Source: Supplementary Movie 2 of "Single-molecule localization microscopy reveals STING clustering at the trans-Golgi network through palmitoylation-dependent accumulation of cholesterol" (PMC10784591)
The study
The authors image STING, a membrane protein, in living mouse embryonic fibroblasts at single-molecule level, and ask how its organisation after activation relates to TBK1, a kinase from the cytosol.

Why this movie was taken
To view both proteins simultaneously in one living cell. The cells are STING/TBK1 double-knockout fibroblasts stably expressing mEos4b-STING and TBK1-HaloTag7. Green: super-resolution (PALM) image of mEos4b-STING, built from many localizations; it appears to be one fixed image under the whole clip. Magenta: single TBK1-HaloTag7 molecules labelled with the dye SaraFluor 650T. The matching figure was taken 60 min after adding DMXAA, a STING agonist; the movie caption does not repeat this. Single panel, oblique-angle illumination, 37 °C, recorded at video rate (33 ms per frame) and replayed in real time; the file seems to show each image twice. No printed clock. Yellow arrowheads were added by the authors to mark places of interest. Scale bar 2 µm.

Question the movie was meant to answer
Where do single TBK1 molecules appear relative to STING, and how does each spot behave over time?

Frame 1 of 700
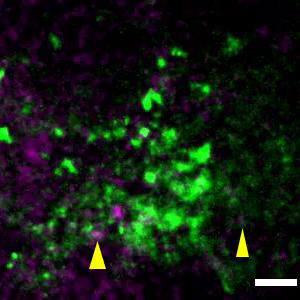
STING is a membrane protein that rests in the ER as a dimer. When it binds an agonist such as DMXAA, it is known to move to the Golgi and trans-Golgi network, where it clusters and its cytosolic tails recruit TBK1. TBK1 dimers bound side by side can then phosphorylate each other, STING and IRF3, which switches on type I interferon genes. Because TBK1 comes from the cytosol, each molecule must find STING, bind and eventually leave. Following single TBK1 molecules tests where they stop and for how long.

STING here looks like the activated state: it is concentrated in dense patches, many up to about a micrometre across, crowded into one region, with smaller puncta around them and only sparse signal elsewhere. This is probably the Golgi area plus vesicles, though no organelle marker confirms it. The STING map is built up over time, so it shows where STING tends to be, not its position at this instant.

One compact TBK1 spot sits beside the main STING mass, and a weaker one lies at the left arrowhead among small STING puncta. Almost nothing stands out yet at the right arrowhead. The hazy TBK1 signal elsewhere is probably fast-diffusing or out-of-focus molecules. One frame cannot show binding; persistence will.

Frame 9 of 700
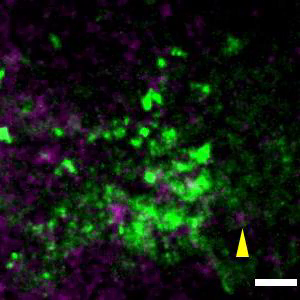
TBK1 is making and losing short contacts, on a scale of about a tenth of a second. These frames span only about 0.13 s, because each image is shown twice. The TBK1 spot among the small STING puncta at the left arrowhead held its place for at least two or three images and then vanished, and the authors dropped that arrowhead. Meanwhile a spot appeared at the right arrowhead, where mapped STING is sparse, and it is still there, though fainter.

A freely diffusing cytosolic protein of this size would probably travel about a micrometre in one 33 ms exposure and blur out, so even these brief compact spots suggest TBK1 was held. The left spot's loss could be unbinding, but one dye molecule bleaching, blinking or leaving focus would look the same. Its arrival was not seen, so its dwell is only a minimum.

The TBK1 spot beside the main STING mass has stayed throughout, now more diffuse, so it is the longer-held one so far.

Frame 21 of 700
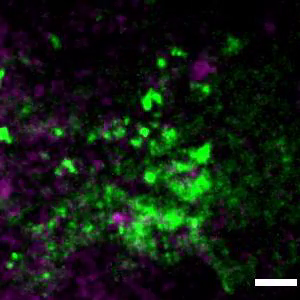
TBK1 is showing two kinds of stop, one brief and one longer. The TBK1 spot at the right arrowhead held its place for about 0.3 s with no measurable drift, flickering in strength, then disappeared along with its arrowhead. Both arrowed contacts are therefore dark within a few tenths of a second. That suits weak, single-site binding, though bleaching or a temporary dark state of the dye could also end the signal. Only weak STING is mapped there, yet the authors' arrowheads mark colocalization, so scattered STING outside the dense patches is a likely partner.

The TBK1 at the edge of the main STING mass has now stayed within a few hundred nanometres for over 0.3 s. It became compact again straight after the last note, so its diffuse look then was a passing fluctuation, not the start of release. Dense STING probably offers several neighbouring tails, which could hold or rapidly recapture TBK1.

A broad TBK1 patch near the outlying upper STING puncta appears only in the latest image; it is probably a moving or out-of-focus molecule, not yet a binding event.

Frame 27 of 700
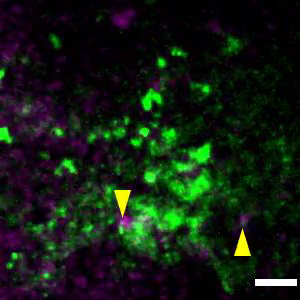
TBK1 has come back to a site it seemed to have left. At the right arrowhead a compact spot reappeared after only about 0.07 s of darkness, at the same position to within about 0.1 µm, and the authors mark it again. So exact a return after so short a gap probably means one tethered TBK1 whose dye blinked, or release and immediate recapture by the same anchor; it weakens my reading that this contact was over. Mapped STING there is weak, so a few STING molecules, or another partner, would have to be enough to hold it.

The TBK1 at the edge of the main STING mass is still held, now for more than 0.4 s, and the authors have marked it with an arrowhead. Its centre shifted by roughly 0.3 µm toward the dense STING over about 0.1 s, while the spot broadened and then tightened again. Such a small step is far slower than free cytosolic diffusion. It would suit TBK1 riding on mobile membrane-bound STING, or letting go and rebinding a neighbouring tail, although part of the shift may be position error.

The broad TBK1 patch near the upper puncta vanished by the next image, which supports a moving or out-of-focus molecule.

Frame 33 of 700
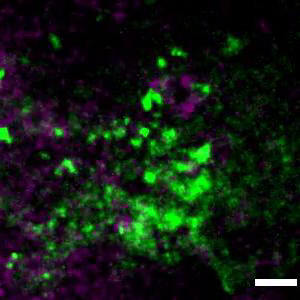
TBK1 has weakened at both marked sites, but neither has clearly left. At the edge of the main STING mass it stayed compact for one more image, then became a fainter, broader signal that is still present near the same place, and its arrowhead was dropped. It was there when the movie began, so it has been held for at least about 0.55 s. At the right-hand site a dim signal also remains where the spot had been. Because that site already went dark and recovered once, fading here cannot be read as release; a dye fluctuation, a small change of focus or true unbinding would look the same at this stage. Longer holding beside dense STING would suit rebinding to neighbouring tails, but one example is not proof.

Near the outlying upper STING puncta, two broad TBK1 patches have strengthened. The upper one was faintly present at nearly the same place in the preceding images, so it may be a slowed molecule; the lower one shifted by about a micrometre or is a new arrival, so it is probably still mobile.

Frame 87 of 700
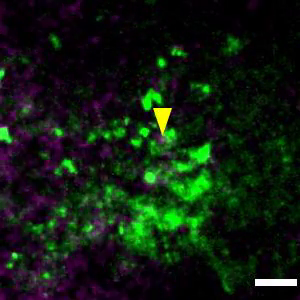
STING at the edge of the main mass held TBK1 for about 1.2 s before it was lost. Over the first part of this 0.9 s, TBK1 stayed weak, moved about half a micrometre onto the dense STING and back, then brightened at the edge and stayed for about another 0.4 s. It kept wandering, at roughly 0.25 µm² per second, which is fast for a fixed anchor but far slower than free cytosolic diffusion and typical of membrane proteins. TBK1 was therefore probably riding on mobile STING or hopping between neighbouring tails; replacement by a second molecule is possible, as is bleaching at the end.

At the right-hand site TBK1 also recovered, stayed fixed in place for about another 0.2 s and then vanished in one step. That contact spanned about 0.7 s in all. So a site with little mapped STING held TBK1 more rigidly than the edge of the dense mass did.

The two broad TBK1 patches near the upper STING puncta were gone within about 0.15 s, so they were probably passing molecules, including the one I thought might have slowed.

A new, dim TBK1 now lies against a small STING patch above the main mass, where the authors mark it. Its persistence is still untested.

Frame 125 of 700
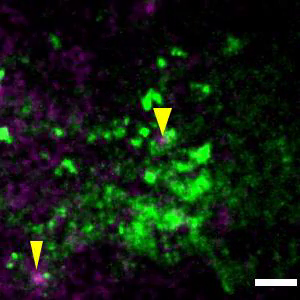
The small STING patch above the main mass is also holding TBK1, or repeatedly recapturing it. TBK1 has now been seen there over about 0.6 s, staying within a few hundred nanometres while it dimmed, tightened into a clear spot, faded and tightened again. A freely diffusing kinase would have left almost at once, so this TBK1 is probably tethered. The dim phases could be dye fluctuation, small focus changes, or one TBK1 leaving and another docking. Long stays are therefore not confined to the edge of the largest STING mass.

A second TBK1 has just become compact about 0.4 µm from a small peripheral STING punctum, and the authors mark it. Broader TBK1 signal lay within about a micrometre of it beforehand, so it may be a nearby molecule that was captured, though I cannot link the two.

Other TBK1 signals beside the mass, and one far from mapped STING, did not visibly settle; these are probably passing molecules or very short contacts.

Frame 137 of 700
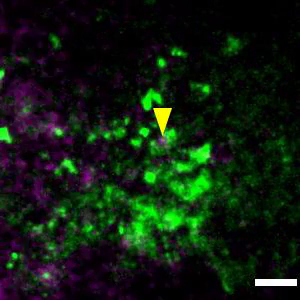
STING at the two marked places is holding TBK1 for different lengths of time. At the small STING patch above the main mass, TBK1 remained through this 0.2 s, clear at first and dimmer later, so this site has now been occupied for about 0.8 s. It barely moved, which strengthens the case for tethering, by one molecule or by several in quick succession.

TBK1 at the peripheral STING punctum stayed compact for only about two images, then weakened and spread, and the authors dropped its arrowhead after roughly 0.15 s. Broad TBK1 signal still surrounds the punctum, now centred closer to it. That could be a loosened molecule still nearby, a second one passing, or a change of focus, so I would not call this a clean release.

Another TBK1 has appeared in a STING-poor gap left of the main mass and kept its place for two images, tightening slightly. This may be a brief capture, but its partner is unknown.

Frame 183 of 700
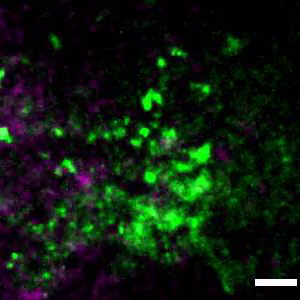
STING at the small patch above the main mass has kept TBK1 for about 1.6 s in all, the longest occupancy so far. TBK1 was present in every image, dimming and brightening with almost no net movement, then became diffuse as the authors dropped their arrowhead. A remnant is still visible, and since the edge site recovered from a similar fade, I would not yet call this release.

TBK1 in the STING-poor gap left of the mass was more than the brief capture I suggested. It weakened for only two or three images, then recovered at nearly the same place and has stayed compact since, so this site has now been occupied for about 0.8 s with drifts of roughly 0.2 µm. Such slow motion suggests tethering to a membrane or large complex. A faint STING punctum is mapped about 0.2 µm away, so a small STING cluster is a possible anchor. Long dwell therefore does not require dense STING.

TBK1 around the peripheral punctum brightened again, shifted by over half a micrometre and vanished, probably a mobile or replacement molecule. Another TBK1 stopped for about 0.2 s between dense STING patches.

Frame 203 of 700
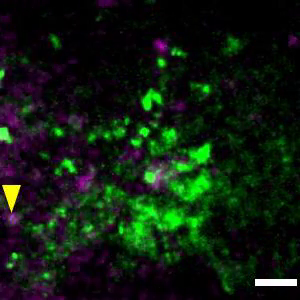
STING at the small patch above the main mass has lost its TBK1. The remnant disappeared within about 0.05 s and did not return over this 0.33 s, unlike at the edge site, so the stay there ended at about 1.6 s, by unbinding or by bleaching.

TBK1 in the STING-poor gap left of the mass is still held. It spread and dimmed, became compact again at nearly the same place, and has just broadened once more. This site has been occupied for about 1.15 s, which strengthens the case for a nearly fixed anchor, such as the faint STING punctum mapped beside it.

New TBK1 arrivals are also stopping. One appeared in a single step between the small STING patches above the mass and has kept its place for about 0.2 s, roughly half a micrometre from bright STING. One near the upper puncta became compact and held for about 0.1 s, but roughly 0.8 µm from their centres, too far for direct contact with mapped STING. The newly marked TBK1 at the far left also lies where mapped STING is weak; signal flickered close by beforehand, so its arrival time is uncertain. Between the dense STING patches, broad TBK1 signal has strengthened but not settled.

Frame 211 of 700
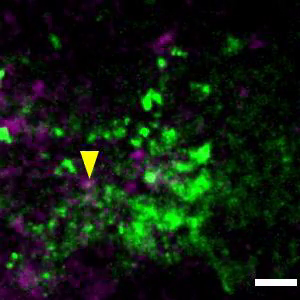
TBK1 in the STING-poor gap left of the main mass is flickering in place rather than leaving. Over this 0.13 s it fell close to background in one image, recovered gradually while still diffuse, and tightened again within about 0.2 µm of where it had been; the authors now mark it as colocalized with STING. The site has been occupied for about 1.3 s. One tethered TBK1 whose dye flickers or moves slightly out of focus explains this most simply, though a local anchor that recaptures TBK1 at once would look the same.

TBK1 among the small STING patches above the mass has brightened and tightened at the place where it has been visible for about 0.3 s, roughly half a micrometre from the nearest bright punctum. This is probably a captured molecule, though its partner is not established.

The other stops look shorter. TBK1 at the far left dimmed, recovered, then spread as its arrowhead was dropped, leaving a weak remnant nearby. TBK1 near the upper puncta weakened and dispersed; the elongated signal there now may be the same molecule moving, or another.

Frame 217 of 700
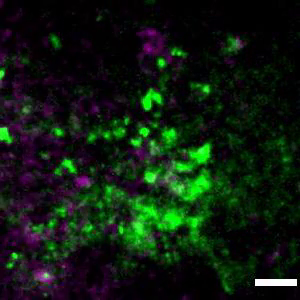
STING-TBK1 contact shows clearly at two outlying sites, because TBK1 has come to lie on mapped STING. At a small lower-left STING punctum, broad TBK1 signal lay about 0.7 µm away, then appeared over the punctum and stayed for two images, tightening in the second. This suggests a slow or passing molecule being captured, though I cannot prove it is the same molecule. TBK1 beside the upper-right STING patch moved stepwise from nearly 1 µm away to overlap its edge, but only in the latest image, so binding there is untested.

TBK1 in the STING-poor gap brightened sharply, dimmed and tightened again within about 0.3 µm. The authors dropped their arrowhead while this spot is still compact, so a lost arrowhead does not by itself mean release.

TBK1 among the small patches above the mass stayed bright for one more image and then weakened, but a faint signal remains in place, so its stay of about 0.4 s has not clearly ended. The far-left TBK1 brightened again and then drifted by close to a micrometre, so it was at most loosely held. TBK1 near the upper puncta kept changing position and spread, so it remains mobile.

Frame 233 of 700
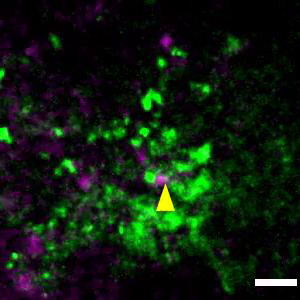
STING in the central cluster may be capturing TBK1 from a pool that lingers between its patches. Broad TBK1 signal there stayed diffuse for about 0.2 s, then a compact spot formed beside the round STING punctum within the last two images, where the authors mark it. Its dwell is untested. Just above, TBK1 between the small STING patches recovered from its fade and stays in place, now about 0.7 s after it arrived.

The two outlying contacts proved brief. TBK1 at the upper-right patch was gone almost at once. TBK1 at the lower-left punctum spread, returned beside it, and now lies about 1 µm away, so my suggested capture was at most a short stop. A second TBK1 is visible at the same time about 1.5 µm above that punctum, so two molecules are moving through this outlying region.

TBK1 near the upper puncta, which I called mobile, has now settled, compact and nearly still for over 0.1 s. Yet it sits roughly 0.7 µm from mapped STING. TBK1 in the STING-poor gap again spread, faded and tightened at the same place. That site has been occupied for over 1.6 s, as long as the best STING-rich site, so slow TBK1 is not explained by dense STING alone.

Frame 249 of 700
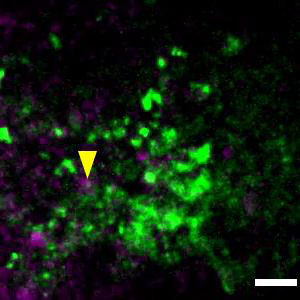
STING's central cluster held TBK1 only briefly and loosely. Over this 0.27 s, TBK1 beside the round punctum spread out, tightened again at nearly the same place, jumped about 0.4 µm toward the neighbouring dense patch, and was gone by the latest image. This would suit a kinase rebinding nearby STING tails before leaving, although a second molecule could have replaced the first.

Just above, TBK1 between the small STING patches was weak but stayed within about 0.3 µm throughout, and has now been there for about 0.9 s. It is probably tethered, though roughly half a micrometre from bright STING.

TBK1 near the upper puncta stayed compact for at least another 0.13 s, then vanished within 0.05 s, as expected for release or bleaching. TBK1 in the STING-poor gap weakened but persists, now for about 1.9 s; the authors mark it again.

At the lower left, the TBK1 that came off the punctum drifted farther away and faded. The second TBK1, above it, has stayed within roughly half a micrometre for about 0.5 s and has now tightened among several small STING puncta. It was present while the punctum was still occupied, so it is a separate molecule.

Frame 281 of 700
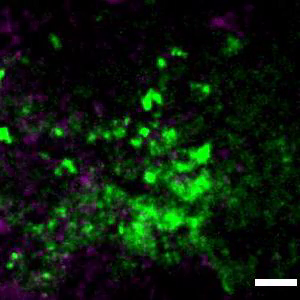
STING's outlying membranes still hold one slow TBK1, while other TBK1 comes and goes over this half second. In the STING-poor gap left of the main mass, TBK1 tightened into a clear spot, spread and weakened, then recovered a dimmer spot, all within about 0.3 µm. It never clearly left, so occupancy there now spans about 2.4 s, which strengthens the case for a nearly fixed anchor. The authors' arrowhead went and returned during this, so it probably tracks when the spot meets their colocalization criterion rather than when TBK1 binds.

The second lower-left TBK1 did not stay. It moved roughly 0.4 µm, then a further 0.7 µm or so, dimming as it went, so it was probably drifting or hopping between weak contacts.

Between the small patches above the round STING punctum, TBK1 stayed for another 0.45 s or so, then disappeared within one image, by release or bleaching. Its whole stay was about 1.4 s, with little net movement and no bright STING closer than about half a micrometre, so it is another long hold outside the dense patches. A broad TBK1 signal near the upper-right patch appeared late and shifted; it is probably passing.

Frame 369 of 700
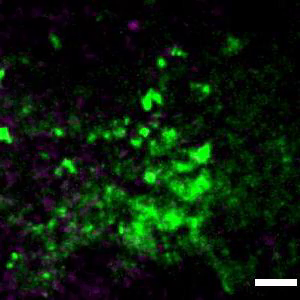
STING at the upper-right patch has now held TBK1 in the clearest overlap with mapped STING so far. A compact TBK1 spot appeared on the patch in a single image, stayed there for 0.5 s without measurable movement, and vanished in a single image; the authors mark it throughout. The broad TBK1 seen nearby earlier had disappeared before this spot formed, so I cannot link the two. One-step arrival and loss suit a single kinase docking from the cytosol and then unbinding or bleaching.

TBK1 in the STING-poor gap left of the main mass was held for about another 1.1 s, marked on and off by the authors, then vanished and has been absent for about 0.3 s. It had been visible in nearly every image for about 3.6 s, the longest stay here, without spreading away from its site. A faint STING punctum lies about 0.2 µm away, so a small STING cluster is the likeliest anchor, though the map cannot prove it.

At the far left, a TBK1 was marked for about 0.1 s and then drifted off by about a micrometre. A TBK1 has also slowed above the upper puncta within the last 0.15 s, over 2 µm from bright STING, so it may be a brief pause or another STING-independent contact.

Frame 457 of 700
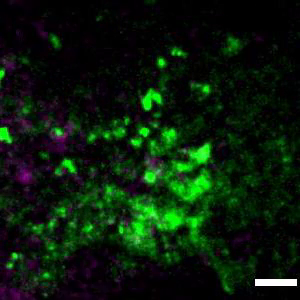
TBK1 was mostly mobile over this 1.5 s, with no long stop like the earlier ones, so most encounters with STING were probably loose or very short. The compact TBK1 above the upper puncta was gone in the next image, which makes it a stop of at most about 0.15 s, ended by release or bleaching. TBK1 did not return to the STING-poor gap left of the main mass, so the stay there has ended.

Among the outlying left STING puncta, broad TBK1 signal overlapped one weak punctum and then left. More TBK1 then crossed a neighbouring bent punctum, overlapping it for only an image or two before lying to one side. This could be one molecule probing STING or several passing ones; it never stayed put as a held molecule should.

Faint, diffuse TBK1 now lies above the round STING punctum, and a compact TBK1 has just appeared at the far left, over 1 µm from bright STING. Neither yet shows binding. The TBK1 haze is also weaker than at the start, probably through bleaching, so fewer labelled molecules are left to report stops.

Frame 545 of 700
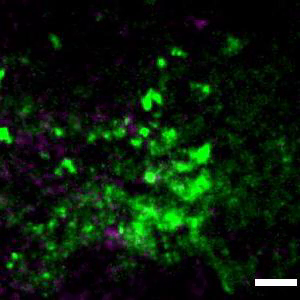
TBK1 has made another slow stop away from the dense STING, and this time its arrest is visible. Above the upper puncta, a TBK1 first jumped about a micrometre between images and blurred, as a free molecule should. It then slowed within an image or two and stayed within roughly 0.8 µm for over 0.5 s, more than 1 µm from bright STING; it is now dimmer and less round. It wandered at roughly 0.1 µm² per second, far slower than free cytosolic diffusion but much as a membrane protein or small vesicle might move. Almost no STING is mapped at this spot, so TBK1 may be riding on mobile STING that the static map misses, or on another partner. I assume one molecule throughout, which the blurred images cannot prove.

STING on the left kept no TBK1 clearly. The compact TBK1 at the far left and the signal around the bent punctum were gone within 0.25 s, and later contact with that punctum was too faint to call binding.

A TBK1 has just stopped for about 0.1 s roughly half a micrometre from the left edge of the main mass, well away from the earlier STING-poor gap. Its dwell is untested.

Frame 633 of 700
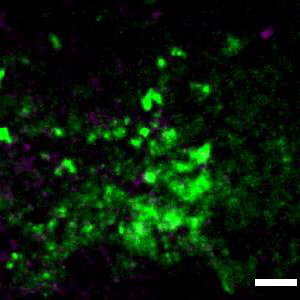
STING outside its densest patches gave the firmest hold in this 1.5 s. Right of the main mass, a TBK1 spot appeared, stayed fixed to within about 0.1 µm for 0.5 s, and vanished in one step by release or bleaching. The authors mark it throughout as colocalization: it lay over weakly mapped STING, roughly 0.7 µm outside the bright patch. A few STING molecules may thus be enough to hold TBK1, although another partner is possible.

At the left edge of the mass, the TBK1 that had just stopped did not stay put. Over about 0.5 s, TBK1 signal spread across the neighbouring STING and reappeared at its border before vanishing. That could be loose rebinding or replacement.

TBK1 above the upper puncta kept moving slowly for another 0.5 s, making about 1.1 s since it slowed, then vanished in one image. About 0.35 s later TBK1 touched the upper-right STING patch, some 2.5 µm away, for no more than about 0.1 s. A released molecule could diffuse that far, but so could a newcomer.

A TBK1 that has just become compact beyond the upper-right patch, and fainter signal beside the round STING punctum, are both untested.

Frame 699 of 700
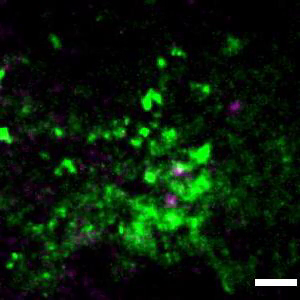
STING at the centre of the cluster has kept TBK1 close for most of this last 1.1 s. TBK1 signal was present in every image for about 1 s, at the left end of the small dense patch beside the round STING punctum, and the authors marked it there twice. It wandered within about half a micrometre, dimmed, then ended bright and compact, partly overlapping mapped STING. Its movement stayed confined rather than spreading with time, which suits loose tethering or rebinding among neighbouring STING tails, though several molecules could have taken turns.

At the upper-right STING patch, contact was brief. TBK1 appeared at the patch edge in one image, stayed for about 0.17 s and was gone, and the authors marked it. Another TBK1 was visible beyond the patch at the same time, so these were two molecules. The outer one approached to about 0.8 µm from the patch centre and disappeared without clearly docking.

Two more TBK1 molecules, one between dense STING patches and one away from them, are untested as the movie ends. Overall, TBK1 stops for tenths of a second to several seconds, both at dense STING and where STING is only weakly mapped, so position alone cannot prove binding.

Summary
Activated STING is known to cluster on Golgi and post-Golgi membranes and recruit cytosolic TBK1; in fibroblasts of this kind TBK1 gathers at the trans-Golgi network (PMC10511044), and TBK1 molecules on one cluster are thought to activate each other. Here STING is mapped to dense patches and puncta, probably the Golgi region, while TBK1 makes repeated stops over about 11.5 s. At the edge of the main STING mass TBK1 wandered slowly for about 1.2 s. At a small patch above it, TBK1 stayed from about 1.4 to 3.0 s. In a STING-poor gap it stayed nearly fixed for about 3.6 s, from roughly 2.2 to 5.8 s. Two marked stops lasted 0.5 s each, with one-step arrival and loss: one on the upper-right patch, one over weak STING right of the mass. From about 6 to 7.5 s TBK1 was mostly mobile, and the last second brought occupancy in the central cluster. TBK1 haze fell by more than half, probably through bleaching, so fewer later stops need not mean weaker binding.

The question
The movie answers this partly. TBK1 stops on or near STING, but mostly not on its brightest patches. Of 37 stops lasting at least three images, 78% lay on or within 0.2 µm of even weakly mapped STING, against 61% expected after shifting the positions at random; bright patches alone showed no excess. All the places the authors marked as colocalization lie on or beside at least weak STING, but those were chosen by them. Stays ran from under 0.2 s to about 3.6 s. Frames 87–183 show the patch above the main mass, 281–369 the clearest overlap (0.5 s), 545–633 the hold over weak STING and 633–699 the central cluster. Frames 137–369 show the long stay in the gap and 457–633 a slow TBK1 with almost no mapped STING. The fixed STING map cannot prove contact at any instant. Unbinding also looks like bleaching, blinking or focus loss, and one molecule can be replaced by another, so these are not binding lifetimes.

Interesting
1. TBK1 in the STING-poor gap was seen in nearly every image for about 3.6 s and barely moved (137–369). A faint STING punctum about 0.2 µm away may be its anchor, so a small STING cluster might hold TBK1 longer than a dense one. I am sure of the stay and unsure of the partner. Imaging both proteins live, with and without agonist and with STING lacking its TBK1-binding tail, would test this.

2. TBK1 did not favour the densest STING (compare 87, 369, 633). In nocodazole-dispersed Golgi, STING occupies both the cis and trans sides but TBK1 only the trans-Golgi network (PMC10511044), so dense STING may lie in the wrong compartment, or its sites may already hold unlabelled TBK1. Confidence is low: one cell, few stops and a static map. A trans-Golgi marker with many cells, compared with binding-deficient STING, would test this.

3. TBK1 comes in two kinds of slow: fixed, as in the gap, on the upper-right patch and right of the mass, and drifting at roughly 0.1–0.25 µm² per second, as at the edge of the mass and above the upper puncta (33–87, 457–633). The drifting ones could be riding single mobile STING molecules or small vesicles, the fixed ones larger assemblies. Confidence is moderate for the motion and low for the cause. Tracking both proteins live with vesicle markers would show whether they move together.

